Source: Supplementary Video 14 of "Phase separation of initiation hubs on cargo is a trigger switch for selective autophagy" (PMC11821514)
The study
The authors ask how selective autophagy starts on its cargo, in budding yeast and human cells. One protein they examine is Atg11, a yeast scaffold protein that binds cargo receptors and helps recruit the autophagy machinery. They study it in cells and as a purified protein.

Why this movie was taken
It is one of three example time-lapses of purified protein; no cells are present. Yeast Atg11 tagged with GFP was purified from Sf9 insect cells, diluted in buffer with 150 mM NaCl (pH 7.5), left about 20 min at room temperature, and imaged by fluorescence microscopy in a chamber slide. Single panel, greyscale; bright signal is GFP–Atg11. The methods give one image every 10 s for 60 min; this file has 126 frames, so it may be only part of a recording. No clock or scale bar is visible in the frames supplied. The concentration used for this movie is not stated (range 0.005–2 µM).

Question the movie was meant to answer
How do the structures formed by purified GFP–Atg11 behave over time, in shape, size, position and relation to one another?

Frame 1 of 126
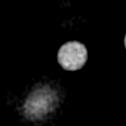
Purified GFP–Atg11 has gathered into compact, protein-rich bodies, with no cargo, receptors or membrane added to organise it. In yeast, Atg11 is a large, coiled-coil-rich scaffold: it self-associates, binds receptors already sitting on cargo, and brings in Atg1 kinase and Atg9 vesicles, so that a phagophore forms where the cargo is. A protein with several self-binding sites can, in principle, condense through many weak contacts, and this preparation shows what Atg11 does by itself at near-physiological salt.

The main body is nearly circular, sharply bounded and filled with GFP–Atg11 throughout, while the surrounding buffer looks almost dark at this display contrast. That fits a dense phase rounded by surface tension rather than a branched aggregate or a hollow shell. The fine mottling inside may be mostly noise, so I would not read it as internal structure. The dimmer, fuzzy body nearby is probably another droplet above or below the focal plane, though a looser cluster is possible; a third is cut off by the field edge.

Roundness alone does not prove fluidity, since a droplet can harden after forming. The test is what follows: liquid bodies that touch should merge and relax into one sphere, whereas gel-like ones should stick and keep their outlines.

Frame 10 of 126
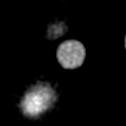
The droplets are mainly moving in depth, with little sign that they are growing or merging. Over about 90 s the main Atg11 droplet stays round, keeps its diameter and sharp edge, and drifts only slightly. It does dim steadily, by about 15%, so constant size alone does not show constant protein: bleaching, a small change in the depth being imaged, or a real loss of density could each do this. Its mottling changes from frame to frame, which supports the earlier reading of noise, though internal rearrangement is not excluded.

The fuzzy body brightens, dims and brightens again within the first 30 s, then stays bright while its neighbour fades. Protein is unlikely to enter and leave so fast; more probably this dense body is shifting up and down relative to the focal plane. It is elongated, with one brighter end, so it may be two droplets close together or overlapping in depth, which this blur cannot separate.

A fainter body above the main droplet also comes and goes, but not in step with the fuzzy one, as expected of droplets bobbing independently and not of a focus jitter shared by all. Nothing has visibly fused with the main droplet, so its fluidity is still untested.

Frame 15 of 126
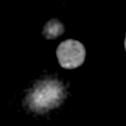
The Atg11 droplets are still shifting in depth, and none has fused with the main one. The large blurred body stays bright for about 20 s, then dims and spreads over the next 30 s as its signal shifts toward the main droplet. The main droplet keeps its size and sharp edge and fades only by a further tenth, continuing its earlier slow decline, so a large focus drift or general dissolution is unlikely; more probably the blurred body is moving away from the focal plane, as its depth keeps fluctuating.

Its brighter end fades most, leaving a more even oval. Two overlapping droplets sliding apart in depth, or beginning to merge, could both do this, and the blur hides which.

The small upper body brightens and rounds up within the last 10 s, probably a droplet coming closer to focus rather than one gaining protein. A dark gap still separates it from the main droplet, so the fluidity test has yet to come.

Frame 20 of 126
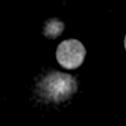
The large blurred Atg11 body is drifting toward the main droplet, covering nearly half that droplet's diameter in 50 s, and now sits just beside it. The main droplet barely moves and stays round, which suggests that it rests on the chamber floor while the blurred body is still suspended, carried by Brownian motion or slow flow. An attraction between them is possible, but one approach cannot show it.

The blurred body briefly shows two lobes with a faint seam, strengthening the idea that it is a pair of droplets. Within about 20 s the lobes give way to one bright centre near the main droplet, with a dimmer tail behind. Fusion could do this, but so could a pair tilting until one droplet lies deeper, and the lasting tail fits tilting at least as well.

A narrow dark gap remains, so contact is not shown. The small upper body only flickers in brightness and holds its place.

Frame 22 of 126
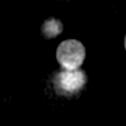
The suspended Atg11 body has reached the main droplet, and the two now touch or overlap in depth, though merging is not yet shown. Within 20 s its bright part slides about 40% of the main droplet's diameter to lie directly beside it, becoming brighter and more compact, as expected of dense protein moving toward the focal plane. A dark gap is still present 10 s earlier; now a dim seam flanked by haze spans about two-thirds of the main droplet's width. That could be a liquid neck opening quickly, or overlap and blurred light from neighbouring surfaces.

The main droplet gains a bright cap on the facing side, mostly in the last 10 s. If both bodies have similar Atg11 density, mixing alone should not make one region brighter, so the cap more probably marks overlap in depth, with more protein along the light path. Local thickening at a new contact is possible.

The main droplet keeps its round outline, so coalescence is not established. The dimmer tail persists, still consistent with a second droplet behind the first.

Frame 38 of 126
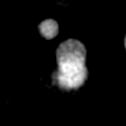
The two touching Atg11 bodies now appear to be coalescing. Within about 30 s of the last note a bright bridge replaces the dim seam, and over the next 130 s it widens until the waist is nearly as broad as the main droplet. Overlapping spheres would keep a notch on each side; here the notches fill in and the pair shortens, as expected when surface tension pulls dense liquid into the neck. This is the first good evidence of fluidity, although blur still hides part of the contact.

Relaxation is incomplete after more than two minutes, suggesting viscous protein, but without a scale bar viscosity cannot be judged. The second body's end stays much brighter, probably because more protein lies along the light path there, as in a tilted or stacked pair; unmixed protein of different density is possible. The dimmer tail shrinks to a small side bulge, perhaps being absorbed.

The small upper droplet sharpens into a disc, probably settling into focus, and remains separate.

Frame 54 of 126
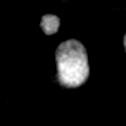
The fused Atg11 body keeps relaxing, but slowly. Over 160 s the remaining notches smooth away and the outline becomes a plump capsule, slightly shorter and wider, its length falling from about 1.6 to 1.5 times its width. This strengthens the case for coalescence, since surface tension pulls a liquid toward the least surface, whereas stuck gel particles should keep their notches. High viscosity probably slows the rounding, though adhesion to the chamber floor could too.

The side bulge fades gradually until almost nothing projects, as if absorbed, but it could also have slipped behind the larger body or out of focus.

The brightness step softens only a little, and the far end stays dim. Uneven height could maintain this, with the original droplet spread thinly on the glass and newer material piled higher; slow mixing of unequal densities is also possible.

The small droplet moves away by about a quarter of its diameter without growing, so there is no sign of attraction to its larger neighbour.

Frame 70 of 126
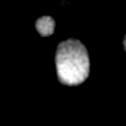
The fused Atg11 body is still rounding up, more slowly than before. Over 160 s its straight flanks bow outward into an oval, and its length falls only from about 1.5 to 1.4 times its width. A viscous liquid slows like this as it nears a sphere, because the force from surface tension weakens, but pinning on the glass or gradual hardening could also brake it.

The step in brightness spreads into a more graded slope, with an intermediate zone between the bright and dim ends. Protein flowing to even out the thickness, or mixing of unequal densities, could each do this; the far end stays dim, so neither is complete. The last haze where the side bulge sat is gone, which still does not separate absorption from loss of focus.

The small droplet shifts sideways by another quarter of its diameter, its edge blurring briefly and then sharpening. It probably remains mobile and not firmly stuck. Its size holds, so there is no visible sign of protein passing through the buffer to the larger body.

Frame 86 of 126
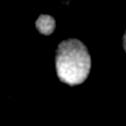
The fused Atg11 body is still relaxing, but its outline changes more slowly. Over 160 s its squarer shoulders round off into a smooth oval, and its length falls from about 1.35 to 1.3 times its width, a small change but one that stands out from the edge flicker over the interval. This continued slow rounding fits a very viscous liquid, while hardening or pinning to the glass remains possible.

The clearer change is inside: the brightest zone shrinks and the intermediate zone extends, giving a nearly continuous slope. The small droplet does not dim, so general bleaching is unlikely; protein is probably still levelling or mixing within the body. The far end stays dimmer even than the small droplet, so it is probably thinner, less dense or less well focused.

The small droplet keeps its size and a clear gap from its neighbour. It no longer drifts far, but it still jitters by about 5% of its diameter between frames, several times more than the settled droplet did before contact, so it is probably not yet stuck to the glass.

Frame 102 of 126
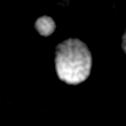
The fused Atg11 body is still rounding: over 160 s it widens by about 3 to 4% and its length falls from about 1.3 to 1.2 times its width, a steady trend larger than the flicker of its edge. The pace is at least as fast as in the previous interval, so the body has not stalled. That fits a viscous liquid still driven by surface tension and argues against complete hardening by this stage.

The rounding is lopsided. The outer edge of the original droplet and one flank hold still, while the opposite flank moves outward, as if part of the rim is held by the glass. Uneven height of the body could also do this.

The brightness slope persists and softens only slightly. A faint corner shows for a while on the dim shoulder facing the small droplet, then becomes less distinct; because the signal there is weak, it probably reflects a thin or poorly focused edge. Such slow levelling suggests that protein moves sluggishly inside, or that the body simply remains thinner at that end.

The small droplet keeps its size, brightness and clear gap, so the two show neither further fusion nor visible exchange of protein.

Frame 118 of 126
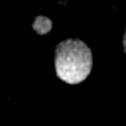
The small Atg11 droplet abruptly stops moving, probably because it has stuck to the chamber floor. Until midway through the interval it still jitters by about 5% of its diameter between frames; then, about 80 s after the last note, it dims by roughly 15% in a single 10 s step, its edge sharpens, and it stays as still as the main droplet did before fusion. It keeps fading, ending about 30% dimmer than at the start of the interval. The fused body shows no matching step and its far end does not fade, so bleaching or a focus change shared by the whole field fits poorly. A change in the droplet's own depth or contact with the glass is likelier, with loss of protein possible. Its half-brightness radius holds, so real shrinkage is not shown. The two bodies remain separate.

The fused body still rounds slowly: its length holds while its width gains about 3 to 4%, bringing it to about 1.2 times as long as wide. That is still a measurable approach to a circle, so a viscous liquid remains a good fit, and neither pinning nor hardening is needed to explain the shape so far. The original droplet's outer edge stays in place, however, so local pinning is possible. The brightness slope persists although the brightest zone weakens, so levelling or mixing is incomplete.

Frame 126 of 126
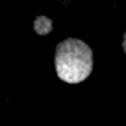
The fused Atg11 body shows no measurable change of shape over the last 80 s, staying about 1.2 times as long as wide, with its brightness slope still present. At the slow pace seen so far only about 0.02 of further rounding would be expected in this time, so this pause cannot show that it has stopped. The small droplet stays fixed in place beside a clear gap and dims by a further tenth or so, beyond its frame-to-frame noise. The fused body's far end does not fade, so bleaching alone fits poorly, but continued settling in depth and loss of protein cannot be separated.

Across the movie, Atg11 alone forms dense bodies, and one pair merges after contact and rounds up over roughly 17 min. That supports liquid-like behaviour, with slow flow inside. The incomplete rounding leaves three explanations open: high viscosity, pinning to the glass or progressive hardening. In other condensates, elastic behaviour also alters fusion speed, so fusion time alone does not give viscosity (PMC8514506). Photobleaching recovery would help test internal mobility. In yeast, such cohesive but deformable Atg11 assemblies could perhaps concentrate receptors and Atg1 on cargo, but this movie contains none of those partners and cannot test that.

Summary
Purified GFP–Atg11 forms dense bodies without cargo, receptors or membrane, so its self-association is enough to build them here. At the start, a round body rests in focus, probably on the chamber floor, while a larger blurred one, perhaps a pair, moves nearby. The blurred body drifts in and touches or overlaps the first at about 3.5 min. A bridge appears within about 30 s and widens until, by about 6 min, the waist is nearly as broad as the original droplet. The notches then fill: the shape is a capsule at about 9 min, an oval by 14 min, and about 1.2 times as long as wide from about 19 min. Surface tension acting on a viscous protein liquid would explain this slow rounding. A brightness slope persists inside, so levelling or mixing is incomplete. A smaller droplet stays separate, drifts slightly away, and at about 18 min suddenly stops jittering and dims, probably as it sticks to the glass. Times assume 10 s per frame.

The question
The movie answers it largely. Frames 1–20 show separate Atg11 bodies, at least one nearly round, shifting in position and depth. Frames 22–38 show contact becoming a broad neck, and frames 38–118 show two bodies rounding into one, which is good evidence of liquid-like coalescence. The length-to-width ratio still falls measurably up to frame 118 and is flat only over the last 80 s, too short to show a stall; a time constant of roughly 12 min toward a circle fits the later relaxation. High viscosity, pinning to glass and partial hardening therefore remain possible. Proximity alone does not cause fusion: the small neighbour stays separate throughout. No body visibly grows except by merging. Blur hides the first contact, and without scale the fusion cannot give viscosity. The two companion examples also show touching bodies rounding into one, to about 1.1 times as long as wide, so the behaviour is not peculiar to this pair.

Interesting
1. The fused body rounds unevenly: the outer edge of the original droplet and one flank hardly move, while the arriving end retracts and the other flank bulges (frames 54–126). The original droplet may be pinned to the glass, which could slow the rounding. Moderate confidence; repeat on passivated glass, with side-view imaging.

2. The original droplet loses about a fifth of its brightness before contact, at constant size, and its far end loses a further fifth or so in the 2 min after contact, then holds steady to the end. Fusion therefore cannot explain the whole loss, and bleaching alone should not stop. Thinning, a change of depth, or flow toward the arriving end could contribute. Low to moderate confidence; take z-stacks, fuse droplets carrying two different labels, and bleach one half to measure internal mixing.

3. The small droplet loses about 15% of its signal in one frame (110) as its jitter stops and its edge sharpens, then keeps fading. The fused body shows no such step and its far end does not fade, so sticking to the glass, with a change in depth, is likelier than bleaching; loss of protein is possible. Moderate confidence that it becomes immobile, low confidence in why it dims; repeat with z-stacks on coated and uncoated glass, and track isolated droplets before and after they settle.

